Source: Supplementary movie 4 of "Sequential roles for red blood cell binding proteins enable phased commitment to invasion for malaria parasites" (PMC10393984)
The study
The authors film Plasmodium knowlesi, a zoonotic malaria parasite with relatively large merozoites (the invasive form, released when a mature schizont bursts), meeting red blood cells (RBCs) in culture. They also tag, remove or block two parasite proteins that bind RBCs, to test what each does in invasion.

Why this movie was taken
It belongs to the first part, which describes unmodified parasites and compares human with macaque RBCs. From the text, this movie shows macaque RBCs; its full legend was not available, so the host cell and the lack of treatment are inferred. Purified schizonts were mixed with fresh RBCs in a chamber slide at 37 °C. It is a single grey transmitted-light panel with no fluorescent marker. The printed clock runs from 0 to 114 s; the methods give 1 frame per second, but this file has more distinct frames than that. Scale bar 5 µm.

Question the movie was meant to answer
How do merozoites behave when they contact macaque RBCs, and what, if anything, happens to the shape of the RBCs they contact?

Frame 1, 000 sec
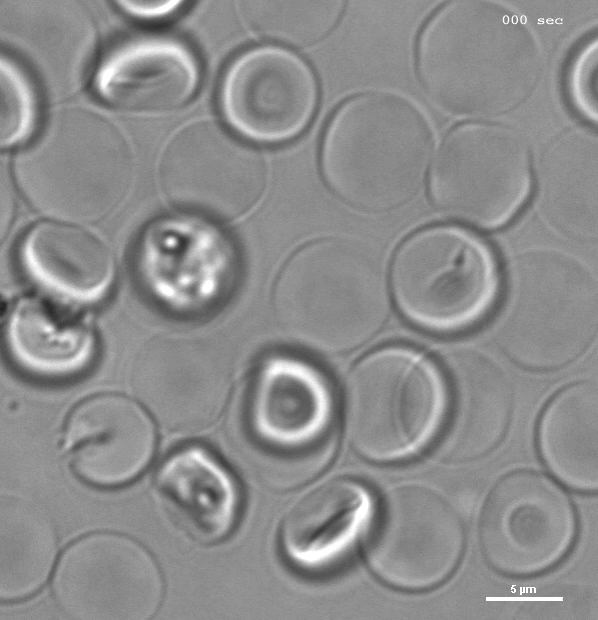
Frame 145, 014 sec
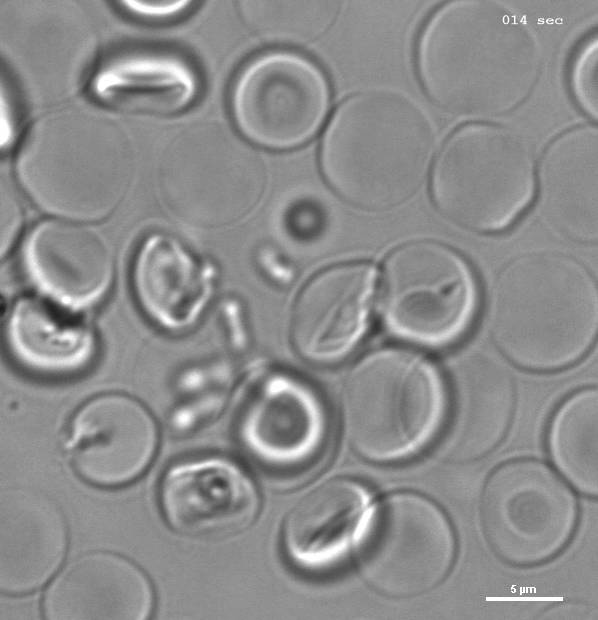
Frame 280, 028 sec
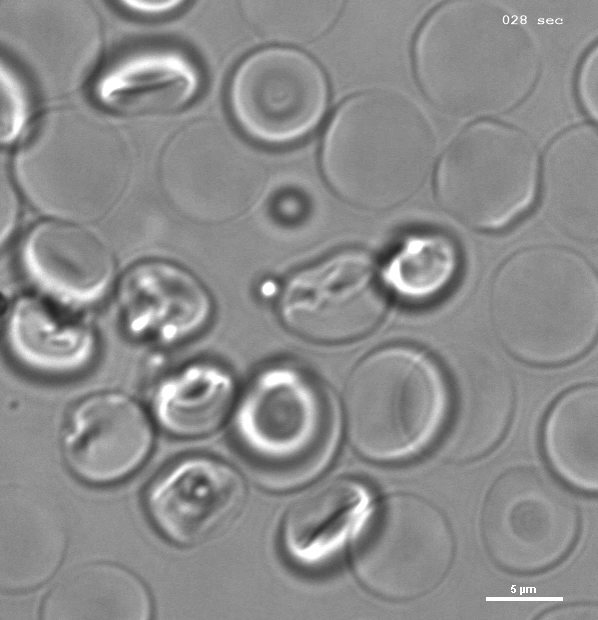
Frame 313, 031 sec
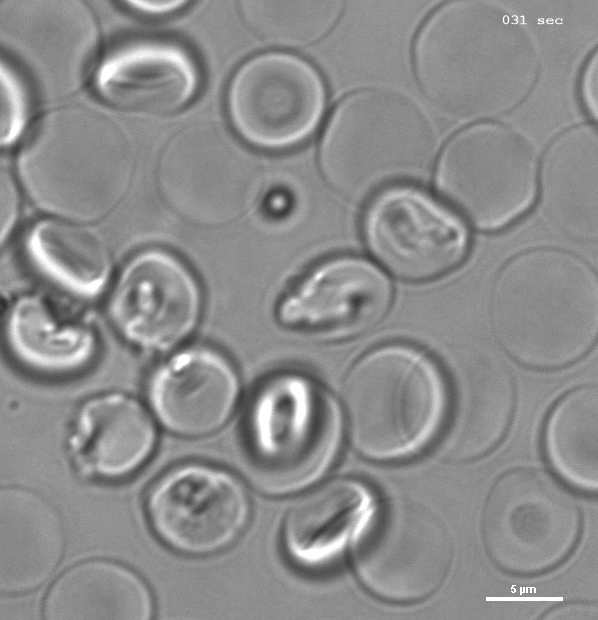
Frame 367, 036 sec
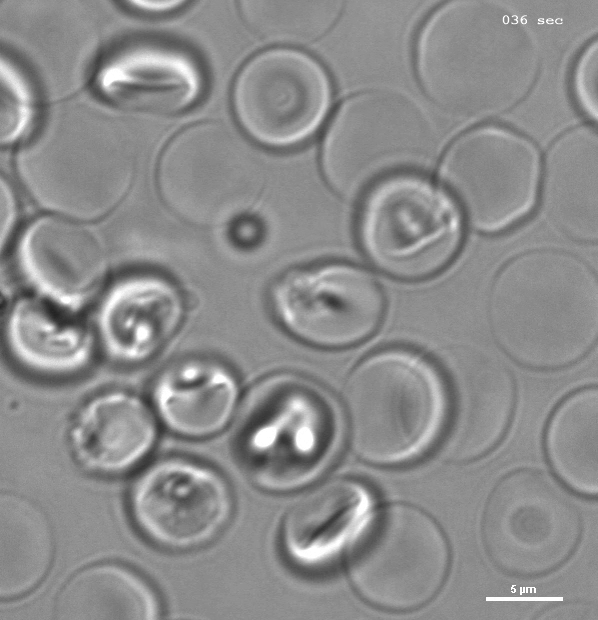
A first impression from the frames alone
Several contacted RBCs shrink in outline, not only the one with probable entry, and perhaps too far for sphering alone. The frames show that the small RBC with the anchored body began as a flat pale disc nearly 7 µm wide and ends near 4.3 µm. The former hourglass RBC goes from roughly 7 µm when first exposed to 4.4 µm. The round pale RBC falls from about 7 to under 5 µm. Rims thicken as outlines shrink, while untouched discs stay large. Much of the loss comes before the probable entry at 71-84 s. A sphere 4.4 µm wide holds about 45 fL, and macaque RBCs typically hold roughly 70 fL. So if these cells are near-spherical, rounding at constant volume would not be enough, and water loss or a cup shape elongated along the optical axis is needed. A calcium-triggered potassium and water efflux started by contact is my guess.

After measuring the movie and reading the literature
Contacted red cells round up; water loss unproven
Six red blood cells touched by malaria parasites shrank in outline, but in the one cell round enough to model, the shrinkage that suggested water loss can be explained by blurred optics around a sphere of normal volume, although some water loss is not ruled out.

Whether these red cells lose water cannot be settled from one focal plane: volume was not measured and no channel was blocked. What can be tested is whether the outlines shrink, and whether the final size forces a volume loss.

The outlines do shrink. When Plasmodium knowlesi merozoites reach these cells, they fold, recover and round up. All six contacted cells measured become smaller, cell A from about 7 to 4.4 µm on its bright-to-dark edge. Four usable untouched cells stay within 3% from frame 577 to the end; two faint ones read 7-9% larger at frame 61, where their fits are poor. Shrinkage is not always lasting: cell P widens again. Much of A's loss precedes its merozoite's disappearance at 71-84 s, and more follows during it. In the DMSO panel of movie 5, three contacted human cells lose 13-30% of gradient diameter and one untouched cell 1%.

The final size does not force a volume loss. A rounded red cell acts as a ball lens, so away from focus its bright ring lies inside the real edge. In A, the bright ring, gradient edge and dark ring are at 3.8, 4.35 and 5.5 µm. Simulated images show that a true 4.4 µm sphere does not give this profile (rms 0.183), while a 5.2 µm sphere does (0.032), with 5.0-5.4 µm acceptable: 65-82 fL. An upright elongated cell 4.4 µm wide fits badly (0.182). This is one modelled cell with assumed optics.

Some results go the other way. Within a single shape class, A's fitted volume falls about 20% across entry: 92 to 74 fL as a sphere, 69 to 55 fL as a flattened body. The best flattened fits also use a higher refractive index late, as water loss would. Constant volume requires the cell to change from flattened (69 fL) to spherical (74 fL). That is ordinary sphering and fits as well, but the images do not prove it.

The nearest known work followed P. falciparum in three dimensions. Invaded cells became more spherical, echinocytosis occurred with entry blocked, and inhibiting the Gardos channel made no difference. The source paper states that invasion usually ends in echinocytosis and cites this movie for strong deformation; Fig. 1 and the searched passages show no cell size. Its other figures and the Supplementary Fig. 1 image were not opened.

Verdict: real outline loss in six of six measured cells, most likely known rounding. The argument that the cell is too small for sphering fails; water loss remains possible, and its proposed cause is untested.

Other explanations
(a) Water loss as well as rounding (the reader's guess, without regard to channel): about 17%. For: the 20% like-for-like fall and the higher late index in oblate fits above. Against: a normal-volume sphere fits equally well, so the loss is not required; Gardos inhibition did not affect echinocytosis in P. falciparum; Yoda1-treated human RBCs were not significantly dehydrated within 6 h in RPMI/albumax. The specific cause, calcium-triggered potassium efflux started by contact, is untested here.
(b) Upright elongated cell or cup: about 5% for A. Prolate h/D 1.5 at 4.4 µm (67 fL) fits badly, rms 0.182. True cups were not simulated. Open for notched cell B.
(c) Focus or drift explains the whole effect: about 3%. Untouched cells are steady from frame 577, but N1 and N2 read 7-9% larger at frame 61, so focus may add a few percent.
(d) Membrane taken into the vacuole can add to A's loss during entry, but not to loss before entry. Inference.

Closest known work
PMC8206130 (Geoghegan 2021; opened, passages read) is nearest: 3-D imaging of P. falciparum invading human RBCs; surface area falls, reduced volume rises as cells become more spherical, echinocytosis follows even when entry is blocked, and Gardos inhibition has no link to it. Same: target cells round up, also without entry. Left as new here: only the outline sizes of six macaque RBCs in one movie.
PMC10113305 (opened, passages read): Yoda1 causes echinocytosis within 30 s, dehydration delayed in culture medium; drug, not parasite.
PMC10393984 (source; opened, passages read): deformation and echinocytosis stated, no size found.
PMC5333951, PMC4344246 and PMC6033891: abstract openings only.

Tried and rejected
Ellipse and circle fits to faint starting discs were captured by neighbouring edges. Dark-ring fits failed on some pale cells. Rapamycin panel: contacted cell 114, 98, 112, 111 px and untouched cell 108, 118, 122, 105 px, jumping between edges or cells; not used as a negative. Movie 5 bar unreadable by script, so µm values dropped. First simulation run stopped at 161 of 320 shapes; a smaller complete set was run.

